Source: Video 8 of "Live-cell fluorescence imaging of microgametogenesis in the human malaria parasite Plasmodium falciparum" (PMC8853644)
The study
The authors develop a widefield live-imaging workflow for following male gametocytes of P. falciparum (NF54 strain), grown in cultured human erythrocytes, as they turn into male gametes (microgametes). They alternate brightfield and fluorescence to limit light damage, and also use the workflow to examine inhibitors.

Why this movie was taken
It is part of the basic description of the late stage, exflagellation, the release of microgametes from the parent cell. No inhibitor is mentioned for this movie. Mature gametocytes kept at 37°C are activated by adding them to xanthurenic-acid-containing ookinete medium at room temperature (21°C). This is a single brightfield panel of one focal plane, taken with a 100x oil objective; no fluorescent marker is shown, so grey levels report only optical contrast. Host and neighbouring erythrocytes may be in view. Objects can move out of the focal plane. Frames were taken with no delay between them; the exact interval, the time since activation and the scale are not printed in the frames.

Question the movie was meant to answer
What can be seen in brightfield of microgametes during exflagellation, how do they move, and how do they relate to the parent cell and surrounding cells?

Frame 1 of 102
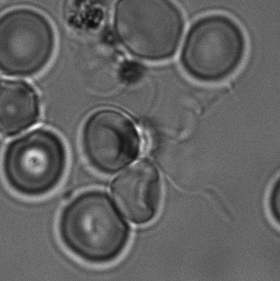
Male gametogenesis is already at its last step here: slender microgametes project into the medium among uninfected-looking erythrocytes. One undulating filament runs from beside the indented erythrocyte into open space, and fainter curved and looped ones lie nearby, partly out of focus. These are probably microgametes, though a still frame cannot show whether each is free or tethered.

From other work, the drop in temperature and xanthurenic acid trigger a cGMP and calcium response in the mature male gametocyte. Within about 15-20 minutes it replicates its genome three times, assembles axonemes in its cytoplasm, leaves its host erythrocyte and releases up to eight flagellar gametes. Each carries a haploid nucleus along a dynein-driven axoneme, and beating both pulls it from the parent and propels it toward a female gamete.

The parent body is not certain. The dark, compact body below the upper erythrocytes and the blurred, refractile material against the central erythrocyte are both candidates; the coarse dark granules at the upper edge are probably haemozoin in a parasite or its remnant. Without a DNA or tubulin label, nuclei and axonemes cannot be resolved. The coming frames test which filaments beat, where they are anchored, and whether they tug on or stick to neighbouring erythrocytes.

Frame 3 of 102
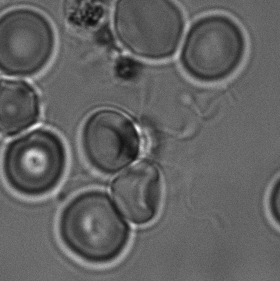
The microgametes are beating, which confirms that at least the clearest filament is a motile gamete and not a passive strand. Beside the indented erythrocyte, its bends deepen and its outer half sweeps sideways while its near end stays by the cell junction, then most of it fades as the beat probably carries it out of the focal plane. Passive drift would not reshape it this way, so dynein sliding along the axoneme is the likely driver. The steady near end suggests a tether or adhesion, though the contact itself cannot be resolved.

The thin arcs around the dark, compact body also change within two frames: the loop beneath it disappears, and the arc beside it straightens toward the central erythrocyte. The body and its smaller neighbour shift slightly while the erythrocytes hold still, so filaments may be tugging on them, although Brownian jostling is possible. This modestly favours the dark body as a parent or residual body. The looped filaments to its right change less.

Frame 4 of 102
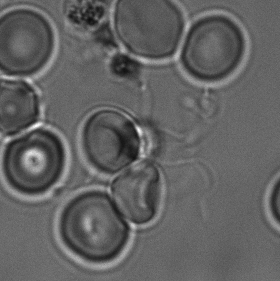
The microgamete beside the indented erythrocyte swings back into focus in a new beat phase: it runs outward from the cell junction, then curves down in a broad arc. Its outer half has changed shape completely while the near end holds its place, which strengthens the case for a tether or adhesion there.

Two other thin filaments, one slanting outward and one running up toward the dark body, also appear to lead to the blurred, refractile material on the central erythrocyte. That convergence makes this material a stronger parent candidate, although the attachments are unresolved.

The dark body shifts toward the upper erythrocyte and its outline changes, with a small bright spot now below it at the end of the upright filament. A gamete may be pulling or pushing it, but tumbling is possible. The looped filaments, described earlier as changing less, are active too: their open V becomes a tight coil under the upper-right erythrocyte. That erythrocyte does not move, so any contact exerts too little force to displace it.

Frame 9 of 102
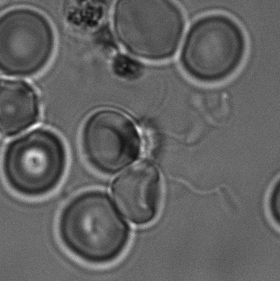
The microgamete beside the indented erythrocyte passes a bend outward along its length. The broad arc sharpens into a kink that moves toward the free tip, and a shallower opposite bend then forms nearer the held end. This outward order fits dynein sliding switched progressively along the axoneme, pushing against the medium. It need not be base-to-tip in axonemal terms: in *P. berghei* the basal body emerges first and lies at the gamete's free tip (PMC4441282), so if polarity is the same here, bends travel toward the basal body. I would soften the "fixed" near end: its visible part slides a little along the erythrocyte margin, so the true anchor is probably hidden, perhaps at the refractile material.

The upright filament swings away from the dark body while its lower end stays near that material. This weakens the dark body as parent and favours the refractile material, from which several filaments now seem to radiate. The coil under the upper-right erythrocyte reopens into a deep loop whose end meets the cell rim and then draws back, so no lasting adhesion shows there.

Beyond the central erythrocyte, a faint streak and dark speck shift briefly and fade, possibly another gamete passing through focus. The erythrocytes stay put.

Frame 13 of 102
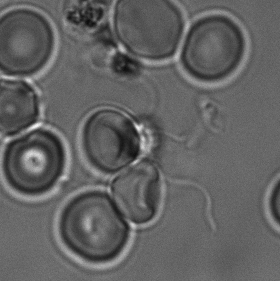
The microgamete beside the indented erythrocyte starts a fresh bend near its held end and passes it outward. The old kink runs off toward the tip, the outer half swings down through the medium, and the filament ends as one smooth arc with its tip in focus. Its near end holds at the cell margin, so the beat sweeps the free part without carrying the gamete away.

The slanting filament from the refractile material and the thicker stretch toward the upper-right erythrocyte now line up as one gamete. Its inner stretch and sharp turn barely move while the distal region collapses into a tight coil, as expected if the gamete is held near the body. A thinner limb ending in a round spot crosses that stretch, so a second gamete may share this space.

The upright filament arches back toward the dark body, and a faint loop appears on that body's far side. A faint line beneath the body nearly joins the two, so this is probably the same gamete reaching past it, and contact remains possible. Beyond the central erythrocyte, the streak and speck recur, ending as a bright spot at a neighbouring erythrocyte's edge, probably another gamete brushing it without displacing it.

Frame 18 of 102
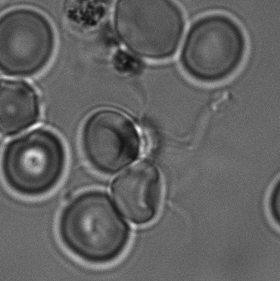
The gamete reaching toward the upper-right erythrocyte extends: its coil tightens and moves outward to that cell's edge, while the stretch behind it straightens and the sharp turn shifts only slightly. Probably its distal axoneme keeps bending while the middle is pulled taut against a hold nearer the refractile material. A second faint strand now runs beside the inner stretch, so two gametes probably share this path, although one folded back remains possible.

The gamete beside the indented erythrocyte swings downward and mostly leaves focus. Its visible near end slides down the cell margin, so the earlier hold there was not the anchor, which again lies out of view. Between these gametes, a broad, blurred band lengthens into the medium, probably another gamete well outside the focal plane. The upright filament sweeps in against the central erythrocyte, beside the refractile material.

Between the lower-left erythrocytes, the faint streak briefly lengthens into a filament, then reappears along the lower cell's edge, strengthening the case for another beating gamete. None of these contacts visibly displaces an erythrocyte.

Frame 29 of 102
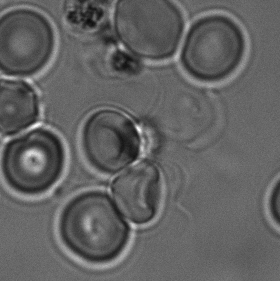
The upright gamete now shows how far it reaches: it bends into an S that carries its outer half beneath the dark body, and that half then folds up along the body's far side while the inner half unbends and fades. The loops seen there earlier were therefore probably its distal part. It passes close enough to brush the dark body, but adhesion is not shown.

The gamete near the upper-right erythrocyte gives up its extended shape. Its inner stretch first smooths into one S-shaped curve leading to the refractile material, then the distal coil opens and the outer half rounds into a broad arc, with a separate curl ending in a bright spot inside it, again suggesting two gametes. The taut middle in my last note was thus a passing beat phase, not sustained pulling. The blurred band beyond them swings through the medium like an out-of-focus beating gamete.

The gamete beside the indented erythrocyte swings outward, extends a long wave into the medium, then folds back. Early in this swing it can be followed to the junction below the refractile material, supporting a hidden anchor there and a shared parent.

Between the lower-left erythrocytes, a filament briefly bridges the gap before a speck settles by the left cell's edge, probably another gamete. The erythrocytes show no visible displacement.

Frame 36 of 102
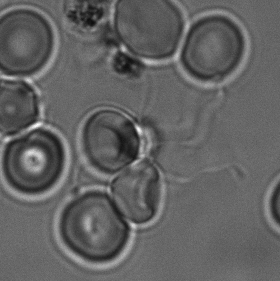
The gametes keep beating in place, and the region toward the upper-right erythrocyte now looks like two gametes sharing a path. As the wide loop opens, the inner curl tightens, moves to that erythrocyte and unfolds into its own strand leading back to the refractile material. Beside it, the outer strand straightens, then turns sharply upward to the cell's lower edge. Two separate strands at once make one folded gamete unlikely. A small notch-like spot appears where the outer strand meets the erythrocyte, which could be local pressing or simple overlap; the cell is not displaced.

The gamete beside the indented erythrocyte swings from its folded position into a long wave, longer than an erythrocyte is wide, ending in a hooked tip. Its near end stays by the junction below the refractile material, so it probably reaches out by unbending rather than by leaving.

The upright gamete withdraws its outer part from the dark body's far side as its inner half straightens, leaving a strand that meets the body's lower edge without visible attachment. Between the lower-left erythrocytes, the streak and speck move to the lower cell's edge, probably as another gamete probes the gap.

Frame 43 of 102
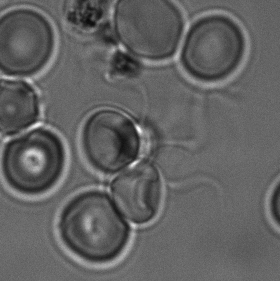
The two gametes below the upper-right erythrocyte beat on without leaving. Both strands are distinct early on, supporting two gametes. The outer one's tip slides past the cell's lower edge into open medium, and the notch-like spot vanishes, so this was transient overlap or contact, not lasting adhesion. Its sharp turn stays almost in place while the outer part swings upright. A persistent bend, unlike the travelling kinks elsewhere, may mean the axoneme is locally held, perhaps on the glass, or keeps a static curvature.

The upright gamete hooks over beneath the dark body. A spot appears under the body where the filament arrives, then slides along its lower margin to the far corner as the arch lengthens. This is probably a tight bend or tip of that gamete seen end-on, brushing past the body without a visible hold.

Beside the indented erythrocyte, the gamete folds into a short, blunt shape, then re-extends as an arch while its visible near end stays by the cell margin. The speck on the lower erythrocyte slides along that cell's outer edge, then a thin line crosses the cell's own image, as if this gamete sweeps over or under it. The cell does not move.

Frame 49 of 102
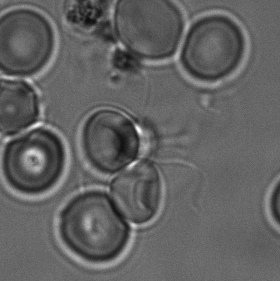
The microgametes now show their common origin most clearly: several strands fan out from the refractile material on the central erythrocyte, making it the strongest candidate for the parent or residual body. The gamete beside the indented erythrocyte bends downward and partly fades, then returns as an S-shaped wave that opens into a long arc. Its inner part can now be followed over that cell's shoulder to this material, so the margin was probably never its anchor.

Below the upper-right erythrocyte, the inner strands still end where the sharp turn lay, while the stretch beyond it blurs. The turn has therefore probably gone out of focus and not unbent. A compact bright spot with a short tail forms nearby, probably a distal coil or a segment seen end-on.

The upright gamete's arch leads to the spot at the dark body's far corner, as expected if that spot is its outer part. As the arch then unbends into a straight strand, the spot darkens and separates slightly, and the dark body moves closer against the upper erythrocyte. The gamete may have nudged it, though timing alone cannot show this. The line across the lower erythrocyte shifts and fades, and the junction spot is gone. No erythrocyte is displaced, and no gamete visibly detaches.

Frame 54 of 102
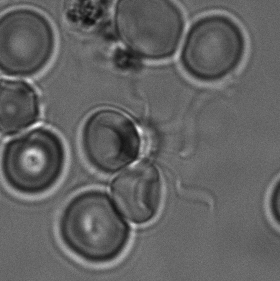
The tethered gametes move from a spread posture into a sharply bent one, as new bends form close to their held ends. The gamete beside the indented erythrocyte first straightens into a long reach, then kinks near that cell's shoulder, leaving an in-focus stretch with a hooked tip. Its inner part dims, but a faint strand still leads back to the refractile material, so this is probably a bend out of focus, not release.

Below the upper-right erythrocyte, the compact spot unfolds into a long strand reaching that cell, supporting a distal coil or end-on segment. The sharp turn comes back into focus close to its earlier place, which supports a persistent bend or local hold near the body while the outer part beats.

The upright gamete also kinks just above the refractile material. The spot below the dark body vanishes as this bend forms, which fits an end-on outer part of that gamete swinging away, although the join is unresolved. A faint filament crosses the lower-left gap and fades, and the lower erythrocyte's rim is briefly interrupted, probably where that gamete crosses it. The erythrocytes stay put.

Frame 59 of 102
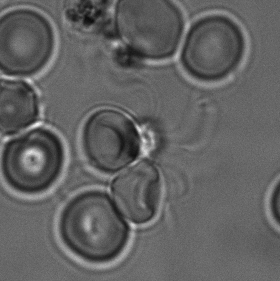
The beating gametes now appear to move the body that anchors them. The refractile material on the central erythrocyte changes from a smooth band to a brighter, ring-like, granular form, and the dark crescent inside that cell shifts too. Neighbouring erythrocytes keep their focus, so the material itself probably rocked or rotated under uneven pulling; a shape change in the body or the cell beneath it is also possible. The fold inside the adjoining indented erythrocyte rounds at the same time.

The gamete beside the indented erythrocyte first loses its outer half from focus, then folds sharply back toward that cell. Its inner strand becomes traceable from the junction below the refractile material out to the bend, supporting my last reading of a defocused bend and not release.

Below the upper-right erythrocyte, an inner strand now links the sharp turn to the refractile material; the turn then softens, as the distal part hooks and shrinks to a compact spot, probably seen end-on. The upright gamete passes its bend outward, which carries its outer half beneath the dark body, close alongside it but without visible attachment.

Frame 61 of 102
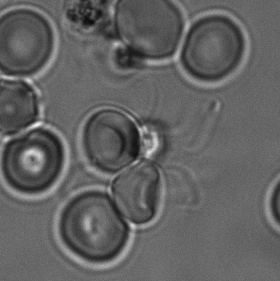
The anchoring body keeps rocking as its gametes bend, supporting my last reading of a movable parent or residual body. The refractile material bulges slightly away from the central erythrocyte, its outer rim brightens, and the dark crescent inside that cell narrows, while the cell's outline holds still. Uneven pulling by several axonemes probably rolls the body on the cell surface, although its own shape change remains possible.

The gamete beside the indented erythrocyte drives its bend outward: the tight fold widens over two frames into a broad arch, ending in a sharp corner where the distal part turns back toward the cell. This again fits bends that start near the held end. Below the upper-right erythrocyte, the sharp turn opens as the strand straightens, and its compact end sharpens and moves outward, so the bend relaxes without visible escape.

The upright gamete's outer half curls closely around the lower and far sides of the dark body, which gains a bright rim there. The rim may be the filament's own optical edge and does not show that the two adhere. A small spot also appears within the central erythrocyte's far edge, probably another gamete crossing over or under that cell.

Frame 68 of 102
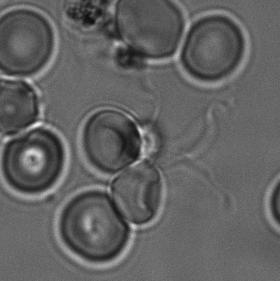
The gametes swing from a folded posture into a long reach while their inner ends stay at the refractile body, so they still look tethered. Beside the indented erythrocyte, the gamete's arch opens and its bend travels outward to a distal kink. A fresh arch then rises near the held end and straightens, leaving a long strand with a hooked tip, as expected when dynein-driven bending restarts next to a tether.

Toward the upper-right erythrocyte, the compact end turns dark and then unrolls into an S-shaped strand with a curled tip, supporting the end-on reading. Its inner turn shifts toward the neighbouring gamete's path, so the two now approach the body from nearly the same point.

The body loses its brightest ring and the dark crescent in the central erythrocyte broadens again. This partial reversal favours rocking over lasting shape change. The indented erythrocyte's shoulder also blurs slightly, perhaps from local tugging or an overlying strand. Within the central erythrocyte's image, a small spot and faint band shift and then vanish, probably another gamete sweeping across it.

The upright gamete first straightens, its outer part still lying beyond the dark body, then becomes wavy with its far end close beneath that body. Contact is plausible but no hold is visible.

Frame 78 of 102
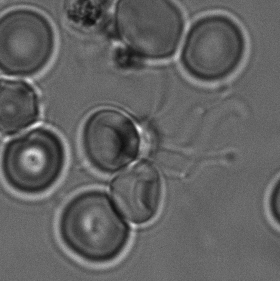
The gametes separate from one another while staying rooted at the refractile body, so its fan now shows at least four strands. The gamete beside the indented erythrocyte shortens from its long reach, rebuilds a broad arch, then ends with a sharp kink near its held end and a compact dark tip. Its inner part leads back to the erythrocyte junction, while a straighter strand leaves the body just above and meets or crosses it. The near-common approach in my last note was therefore probably crossing paths, not a shared root.

Toward the upper-right erythrocyte, a single straightened strand gives way to two, one bent at a bright spot and reaching the cell's lower rim, the other arched, strengthening the two-gamete reading. The upright gamete throws a large S-wave whose outer part runs beneath the dark body, then unbends. Its outer part slides along the body and away, arguing against lasting attachment.

The refractile body returns to its smooth band, and the indented erythrocyte's inner fold becomes sharper and squarer without the cell moving. Gamete tugging could deform or tilt that cell, as could the adjoining body's rocking. A faint band shifts again within the central erythrocyte's image, probably a crossing gamete. No gamete visibly detaches.

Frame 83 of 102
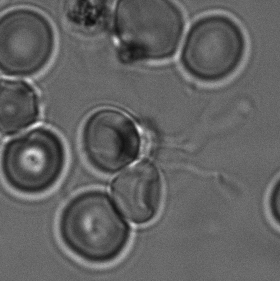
The held gametes complete a clear outward stroke. Beside the indented erythrocyte, the kink near the gamete's held end moves steadily outward in each frame, covering about half an erythrocyte's width in five frames, until only the distal part bends, leaving a long, nearly straight reach into the medium. The inner end stays by the junction below the refractile body, so dynein sliding is probably sending a bend along a tethered axoneme.

As this gamete swings away, the straighter strand above it can be followed from the body through an upward turn into the filament approaching the upper-right erythrocyte. My last note's crossing strand is therefore probably that gamete's inner part. A small dark spot sweeps back and forth along the erythrocyte's lower rim, leaving and returning, which indicates transient brushing without adhesion.

The upright filament straightens, shortens to a dark-ended stub and leaves focus. The dark body jumps abruptly over the upper erythrocyte's margin only after that, so the visible filament did not pull it, although an out-of-focus part could. A faint band sweeps within the central erythrocyte's image, probably a gamete running from the refractile body over or under that cell. The indented erythrocyte's squared fold rounds again, suggesting reversible deformation or tilt.

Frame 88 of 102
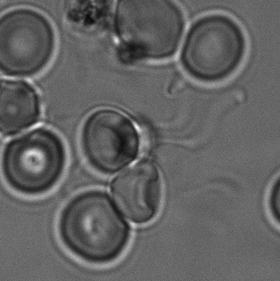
The tethered gametes are now in different phases, so each axoneme probably controls its own beat. Beside the indented erythrocyte, the long reach buckles upward into a kink, collapses to faint loops near its held end, then largely leaves focus. Only a faint distal arc remains in the medium, and its link to the body is lost from view, so neither release nor attachment can be judged here.

Above it, the gamete with the sharp upturn and compact tip nearly keeps its shape, as if pausing or beating slowly. A separate strand curves from the refractile body to the upper-right erythrocyte, where a hooked segment appears, presses in along the rim, then projects as a dark V-shaped stub, either a tip or a tight bend. I would therefore assign the rim-brushing spot in my last note to this second gamete. The erythrocyte does not yield.

A faint filament briefly crosses above the central erythrocyte, possibly the upright gamete sweeping away from the dark body. The band within the central erythrocyte's image shifts toward the lower-left gap and fades, probably the gamete that probes that gap. The indented erythrocyte's fold sharpens again, which fits recurrent tugging or tilt.

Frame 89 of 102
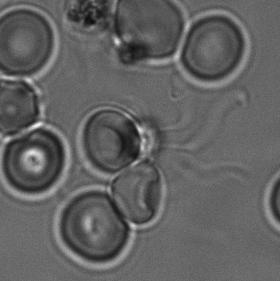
The refractile parent or residual body rocks again, and this time the inner ends of the gametes appear to move with it. Within one frame interval its smooth band becomes a bright, granular, ring-like form that bulges away from the central erythrocyte, though less than before, while the dark crescent inside that cell shifts toward the body. The two strands leaving the body also shift slightly toward the indented erythrocyte together, as expected if they are rooted in something that rolls or tilts. Their own beating also shifts them, so this match is only suggestive. The neighbouring erythrocytes keep their focus and place. This look appeared earlier and then reversed, so its return favours recurrent rocking, probably from uneven axonemal pulling, over a one-way shape change.

The gamete beside the indented erythrocyte returns as an S-shaped wave, with a faint inner stretch reaching back toward the body. This makes its earlier disappearance more likely a defocused beat than release, although the join is unresolved. The sharply upturned gamete changes little, while the second gamete's dark stub near the upper-right erythrocyte thins to a faint V ending in a small spot, probably as this part leaves focus.

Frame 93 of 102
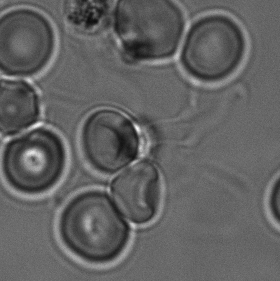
The second gamete sends a sharp bend outward while its inner stretch stays rooted at the refractile body. The dark stub below the upper-right erythrocyte returns, moves sideways along that cell and joins the strand from the body as its upright outer part. This shows the stub was a travelling axonemal bend; the true tip is probably hidden at or beneath the cell rim. The neighbouring upturned gamete keeps its compact end almost in place but tightens its inner turn.

Beside the indented erythrocyte, the gamete briefly straightens into a long reach traceable to the junction below the body, then fades to a faint distal arc. That again argues for a defocused beat and not release. A filament flickers above the body, and streaks appear on the far side of the central erythrocyte, perhaps the upright gamete sweeping across. The body stays granular but bulges most midway and then narrows, consistent with continued rocking.

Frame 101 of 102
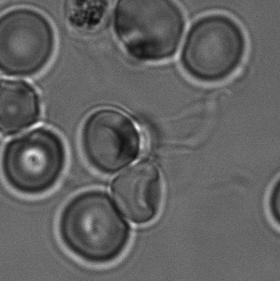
The second gamete probably sweeps its distal part across the upper-right erythrocyte, supporting my last note's view that its tip was hidden there. Its upright part first meets the cell rim and disappears, then a small spot moves across the cell's image and a compact spot emerges beyond the far lower rim. The erythrocyte stays put, so this looks like passage over or under it without lasting adhesion. Meanwhile the strand from the refractile body straightens.

The upturned gamete reaches outward, then hooks back toward that cell while its inner turn rounds and shifts outward, as a travelling bend would. The refractile body returns to a smooth band, another reversal favouring rocking.

Near the indented erythrocyte, a short inner strand sharpens beside the body while a faint distal arc persists; their join is unresolved. An upright filament briefly appears from the body's upper edge, strengthening its link there over the dark body. No release is visible so far, so the gametes beat strongly while apparently still tethered.

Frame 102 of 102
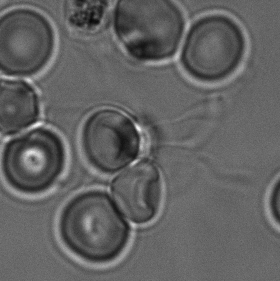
The gametes are still beating on the refractile body as the movie ends, and the one beside the indented erythrocyte now looks continuous again. Its short inner strand and the faint distal arc, whose join my last note could not resolve, are replaced by a faint wave running from near the body, down past that cell's shoulder and out into the medium. This favours a tethered axoneme moving through focus over a released gamete, although the innermost stretch overlaps its neighbour's strand.

The upturned gamete draws its hooked end back to a compact spot, and the spot beyond the upper-right erythrocyte is gone, so that contact did not last. The bright-centred left erythrocyte's rim is interrupted where it faces the lower-left gap, and a faint streak lies above the central erythrocyte; other gamete segments are probably crossing there. No erythrocyte moves.

Across the movie, several gametes beat from one rocking body and brush or cross nearby cells, but no detachment is visible.

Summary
Male gametes of *P. falciparum* beat vigorously throughout while apparently still rooted in their parent or residual body. The interval is unknown, so times are frame numbers. From other work, cooling and xanthurenic acid trigger rapid genome replication and axoneme assembly, and the beating axonemes then pull haploid gametes out. The movie opens after those steps, with slender filaments already projecting (frame 1).

By frames 3-9 their bends change and travel outward, as expected from dynein-driven axonemes. In *P. berghei* the basal body emerges first, at the free tip (PMC4441282), so these outward bends may run toward it. Several filaments lead back to refractile material on the central erythrocyte, most clearly at frames 49 and 78. This is the likeliest parent, although attachments are unresolved. Gametes alternate between folding and long reaches; at frames 78-83 one kink travels about half an erythrocyte's width outward. At frames 58-76, and more weakly at 89-99, the body turns ring-like and granular and then reverts, probably rocking under uneven pulling. At frame 102 the gametes are still beating, with no visible detachment.

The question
The movie answers partly. Movement is clear: thin, flexible gametes longer than an erythrocyte is wide pass bends outward, fold, re-extend and leave focus (frames 9, 54, 78-83), apparently out of phase with one another (frame 88). One bend, below the upper-right erythrocyte, stays near the same place for most of the movie while the part beyond it beats, as if that inner stretch is held or stiff. The relation to the parent is probable: at least four strands fan from one body (frames 49, 78, 83, 102), and a blurred band at frames 13-33 is probably another, out of focus. Joins are blurred and nuclei unseen.

Contacts look transient (frames 36-43, 93-102), though one focal plane cannot separate touching from crossing over or under. Gametes also seem to cross the lower erythrocyte (frame 43) and the central one (frames 60-64, 73-86). The upper-right and lower erythrocytes stay within about 1% of a cell width; the left one drifts about 3% and partly returns, for unknown reasons. In *P. berghei*, gametes adhere to surrounding erythrocytes in exflagellation centres (PMC4441282), but no lasting adhesion of the visible tips shows here. Whether the central erythrocyte is the former host or only a neighbour remains open. Release itself is not shown.

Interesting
First, the dark body moves about 0.4 of an erythrocyte's width, from beside the upper erythrocyte to within its image, with its largest step at frames 82-83. The upright gamete repeatedly loops beneath and around it (frames 20-30, 38-47, 58-64, 70-73). It could be parasite material or debris nudged by that gamete, or moving for another reason. The movement is clear, its cause uncertain; z-stacks with DNA and tubulin labels would help.

Second, the coarse dark granules at the upper edge differ in arrangement between frames 1, 18, 54, 83 and 102. If they are haemozoin, the crystals may be loose in a fluid compartment or the whole body may be turning. Confidence is moderate; particle tracking, with polarised light to identify haemozoin, would test this.

Third, the indented erythrocyte's fold tends to be squarer when the refractile body is a smooth band (frames 43-57, 77-82) and rounder when the body is ring-like (frames 58-76). The rocking body or its gametes may load this cell's membrane. Confidence is low because overlap could mimic this; membrane-labelled erythrocytes imaged with and without a dynein inhibitor would test it.

